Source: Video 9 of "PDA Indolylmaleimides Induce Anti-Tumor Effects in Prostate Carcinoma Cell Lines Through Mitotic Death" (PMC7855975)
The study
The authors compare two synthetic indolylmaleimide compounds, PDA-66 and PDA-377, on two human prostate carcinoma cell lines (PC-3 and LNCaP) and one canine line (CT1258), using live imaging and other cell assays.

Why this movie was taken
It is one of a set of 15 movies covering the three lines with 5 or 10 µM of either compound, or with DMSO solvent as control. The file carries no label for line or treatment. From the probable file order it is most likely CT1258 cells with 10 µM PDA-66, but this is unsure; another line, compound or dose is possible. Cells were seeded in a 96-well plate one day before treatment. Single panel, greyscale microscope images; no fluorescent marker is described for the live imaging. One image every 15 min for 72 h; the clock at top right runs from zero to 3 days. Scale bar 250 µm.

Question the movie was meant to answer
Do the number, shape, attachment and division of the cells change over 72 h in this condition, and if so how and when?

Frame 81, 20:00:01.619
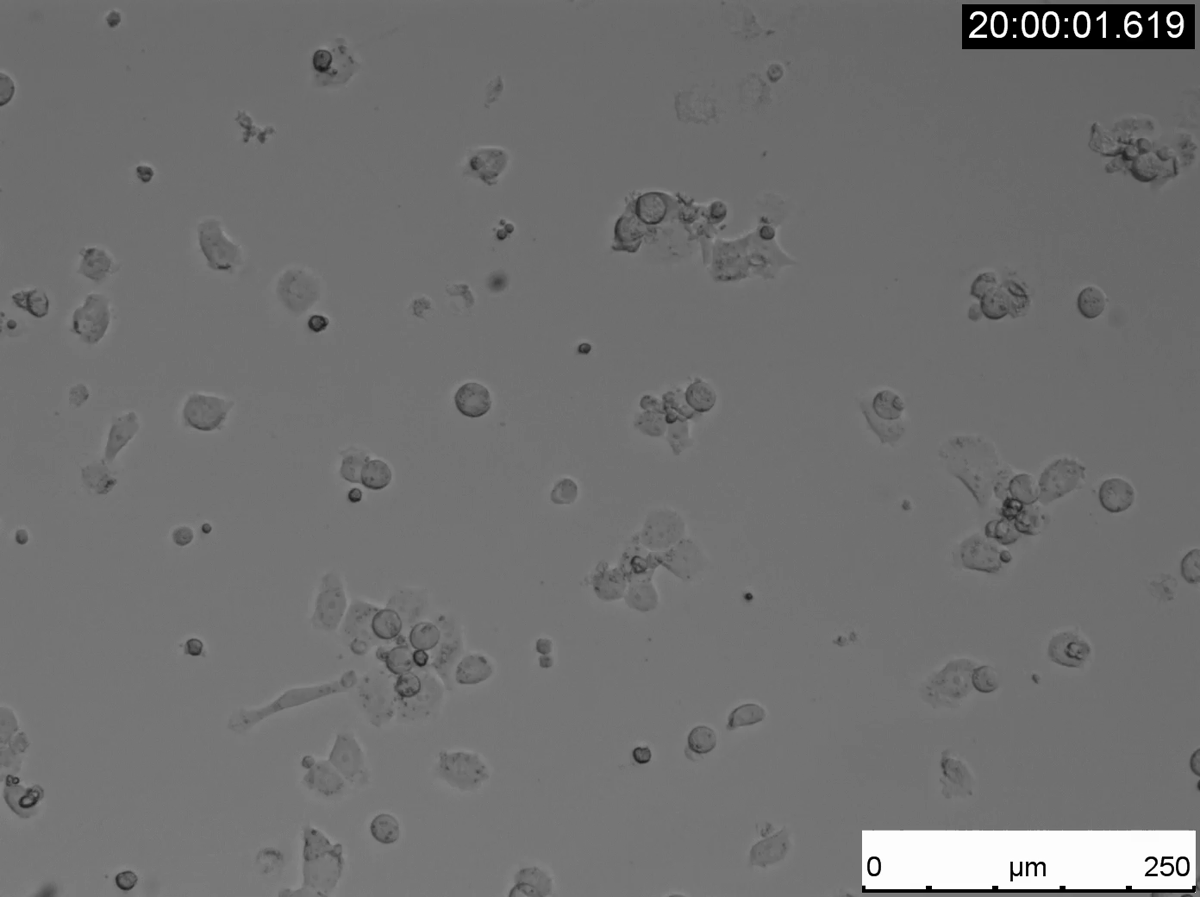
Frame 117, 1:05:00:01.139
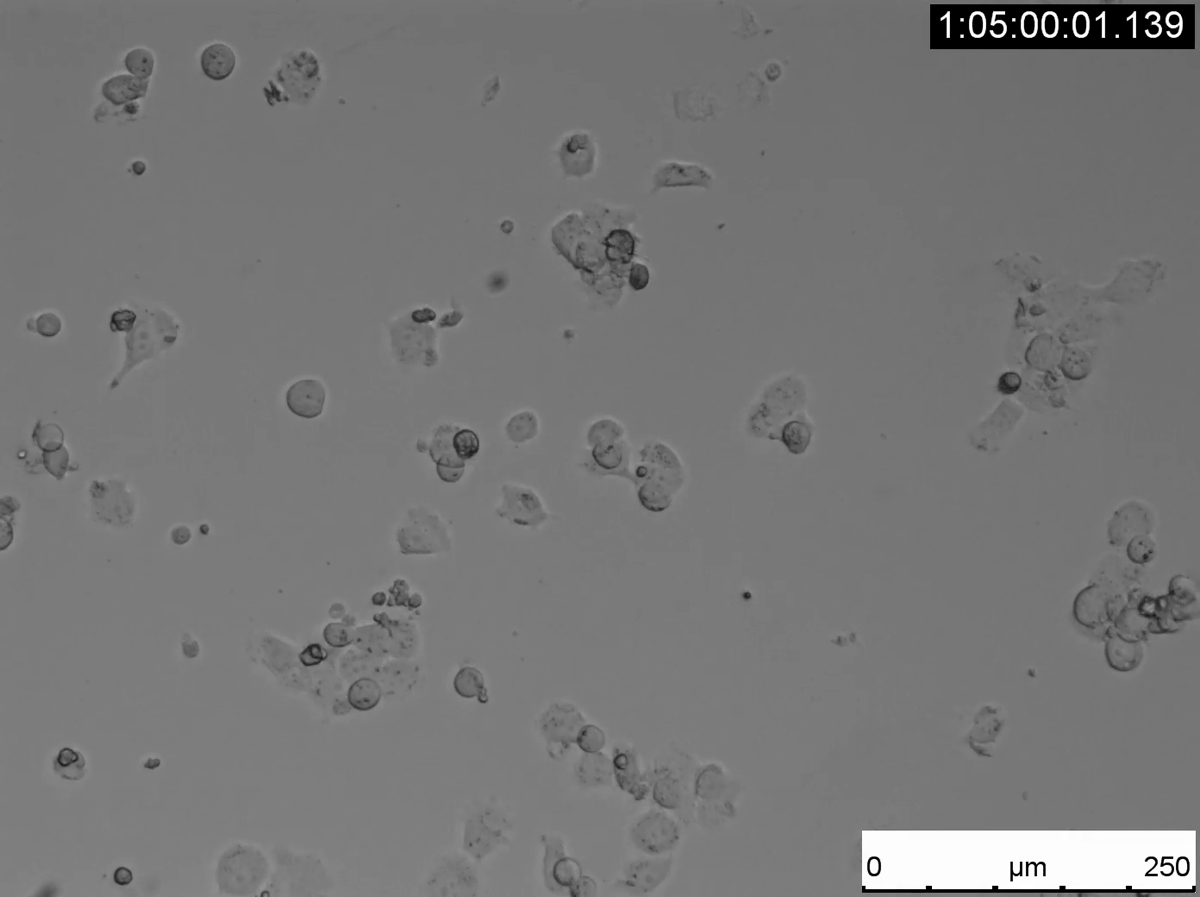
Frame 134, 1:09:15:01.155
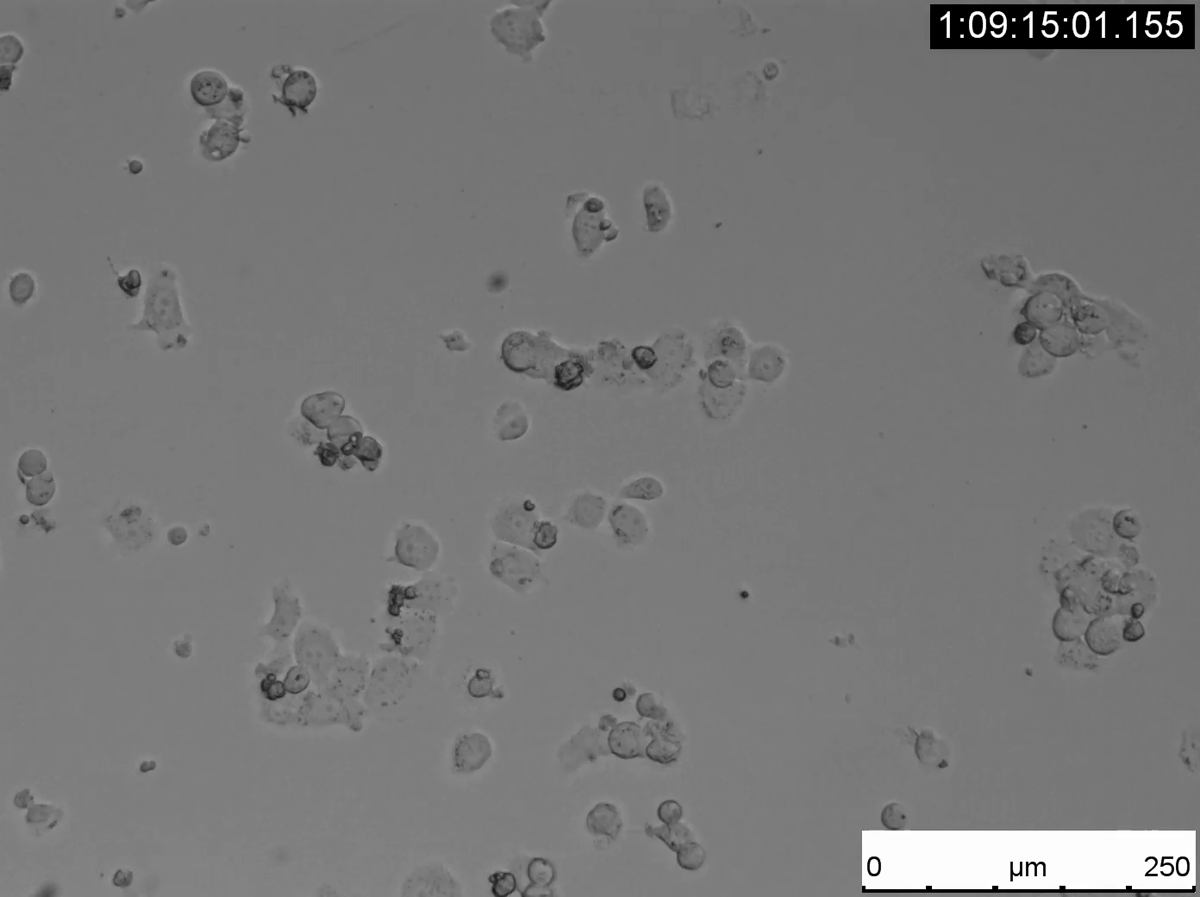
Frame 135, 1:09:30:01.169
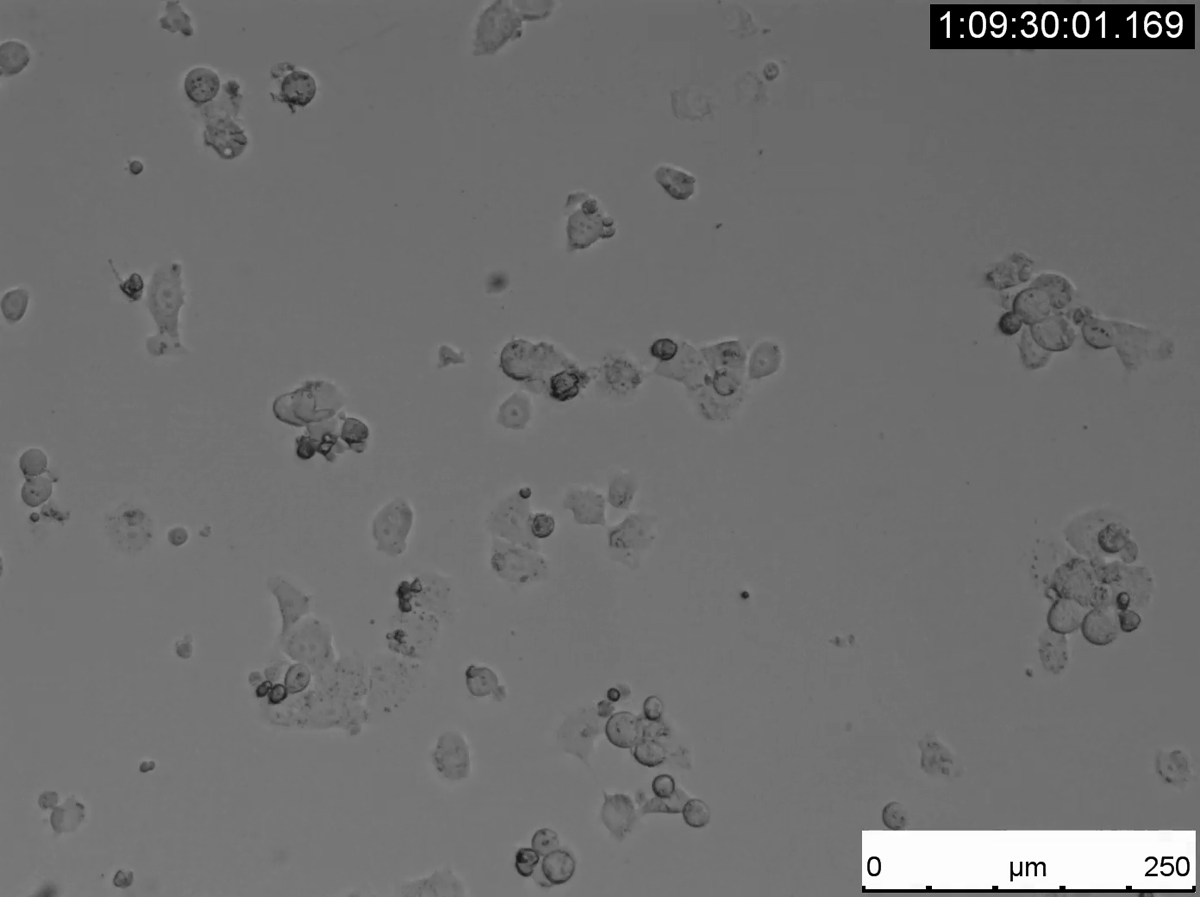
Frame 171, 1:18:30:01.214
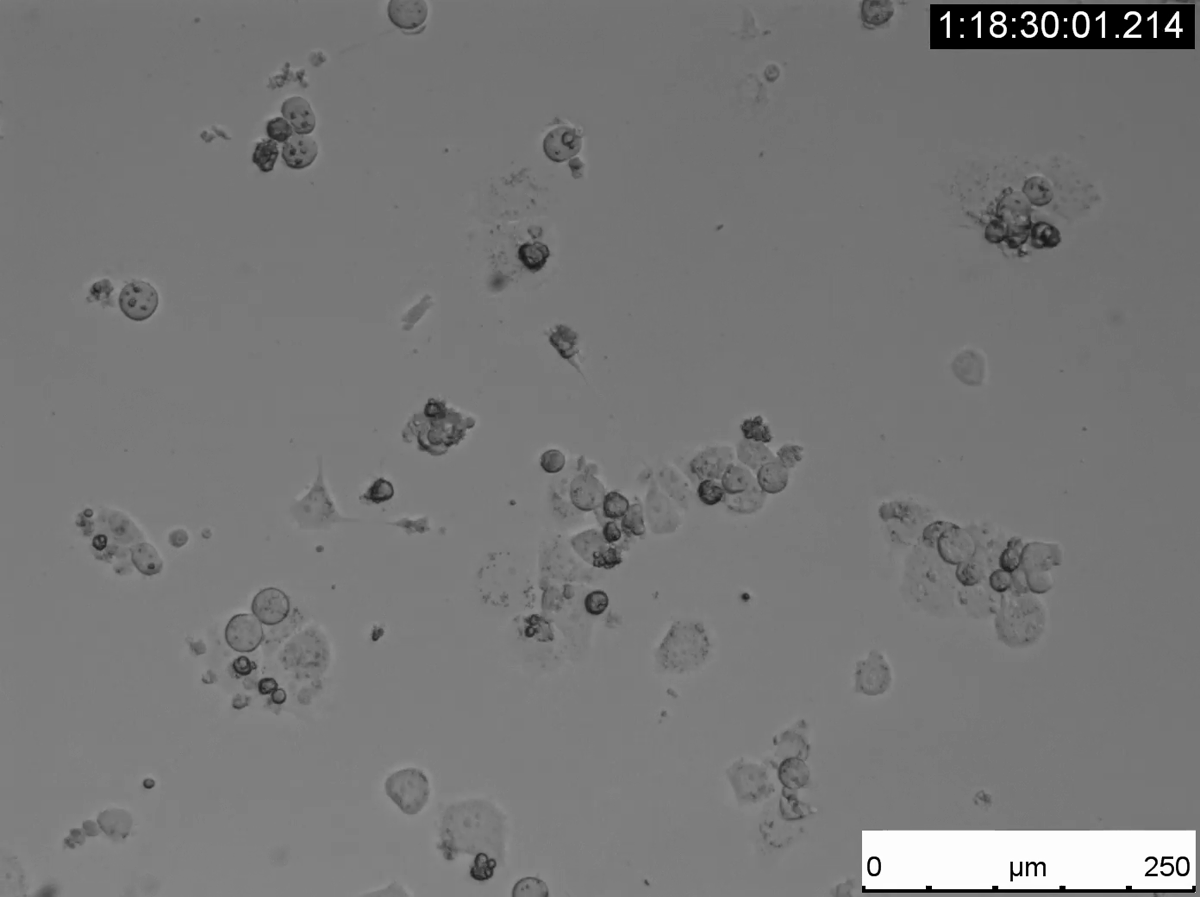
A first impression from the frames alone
Viable cells enlarge while division is not seen, which would keep covered area constant as cell number falls. Measured sphere diameters rise from about 19 to 24 µm on the first day to 27 to 29 µm at 26 to 39 h and 35 to 38 µm in two late spheres that later re-spread. For spheres, going from 21 to 36 µm is roughly a five-fold volume rise. Covered area is about 13% at the start and 14% at the end, although intact cells are fewer by eye. Inference: mass growth continues through failed divisions, giving polyploid giant cells. A label-free area or confluence readout would then miss the loss of cells. Swelling and selective survival of cells that were large from the start are alternatives.

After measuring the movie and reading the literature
Late rounded cells are larger; area unchanged
In this drug-treated culture some late rounded cells are larger than any measured in the presumed untreated culture, and one followed cell grew without dividing, while covered area hardly changed; the paper already reports enlarged multinucleated cells and falling cell counts.

Three tests that would settle the claim were not possible: DNA content, dry mass and nuclear number cannot be read from these images. Intact cells were not counted either, so cell loss in this field is by eye only.

Microtubule-disrupting drugs stop cells in mitosis. Some die; others slip out undivided and can go on growing. The first reader suggested that such growth keeps covered area constant while cells are lost.

Enlargement is seen. Detected spheres over 26 µm made up 40 of about 195 after 24 h, against 7 of about 272 before, several of those poor fits. In Video_7, presumed to be the DMSO control, there were 0 of about 433 up to 54 h, maximum 24.1 µm. Detections repeat the same cells, so they are not cell numbers. Two spheres fitted individually measured 27.9 µm at 26-29 h and about 38 µm at 64-67 h; the second spread again. Video_8 repeats the rise. Videos 3 and 15 did not show it, but the detector visibly failed there. Line and dose labels are inferred from file order.

One cell was followed. It rounded at about 22 µm at 9.5-12.5 h and again at 27.9 µm at 26 h, apparently without fusing. That is 1.9 times the volume, with single fits allowing 1.4 to 2.9. Its early roundings were blebbing, so a failed mitosis is not shown. The five-fold figure compares different cells.

Several measurements go against the stronger claim. The median diameter does not rise, and large spheres are few. At least one cell appears to complete division, at frames 32-35. Covered area stays at 12.7-16.3%, but dark, dead-looking material rises from 0.63% to 3.25% of the field, so growth alone does not hold it up. A confluence reading would still show treatment, because the control fills to 89%; it would miss only whether cells stopped or died.

The source paper already gives the biology: enlarged multinucleated cells in staining and live imaging, explained by slippage, and low treated counts. Figures 3, 5 and 6, which show other assays, were not opened. PMC3656927 already shows that drug-enlarged cells mislead metabolic assays, though it saw no mean area increase with microtubule agents in HT29. What remains is a size and area course for a reported effect. Growth without division is likely, about 70%; slippage as the route in these cells is inferred.

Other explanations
1. Water swelling without growth, about 10%: against, steady diameter in 2 of 2 spheres over 3-4 h and re-spreading; for, no mass measurement, and swelling between roundings is not excluded.
2. Selective survival of cells large from the start, about 10%: against, no sphere over 22.6 µm at 0-6 h and the 1 followed cell enlarged; for, late giants were not traced to frame 1, and flat cells at the start were not sized.
3. Fusion or cell-in-cell uptake, about 7%: for, ring-in-cell pictures and clusters, and the late 38 µm sphere arose beside debris and other bodies; against, the followed cell enlarged while isolated in the sampled frames.
4. Focus or detector artefact, about 3%: the same detector gives 0 of about 433 in the presumed DMSO movie, and most fits after 24 h look sound.

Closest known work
Nearest for the phenomenon: PMC7855975 (source, opened): enlarged multinucleated cells, slippage and falling counts after PDA-66; what is left is only the size-time and covered-area measurement.
Nearest for the readout caveat: PMC3656927 (opened in passages): some cell-cycle drugs enlarge cells so ATP/MTS assays misstate cell number. Differs: metabolic assays, human lines, and no mean area increase with microtubule agents in HT29 at 48 h, which goes against a general rule.
Abstract openings only: PMC6115892 and PMC5578069 (enlarged dormant cells, limits of multiwell viability assays); PMC9960874 (giant cells by repeated slippage, MDA-MB-231 with doxorubicin); PMC5085236 (same compounds, canine lymphoma).

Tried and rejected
Hough cut-off 0.6 missed obvious large spheres, so 0.52 plus brightness and texture limits was used. The filter failed in Videos 3 and 15; its negatives there are not used. Edge fits in clustered or moving Video_8 cells were unstable (22.6 to 39.2 µm, with 39.2 then 31.6 for apparently the same sphere) and are not relied on. No automatic count of intact cells: clusters and debris overlap. No frozen frames (minimum frame difference 1.5 grey levels). Rejected: 'division is not seen' as absolute. Corrected from the first version: the DMSO size check ends at 54 h, not 60 h, and 'population shrinks' is no longer claimed from this movie.

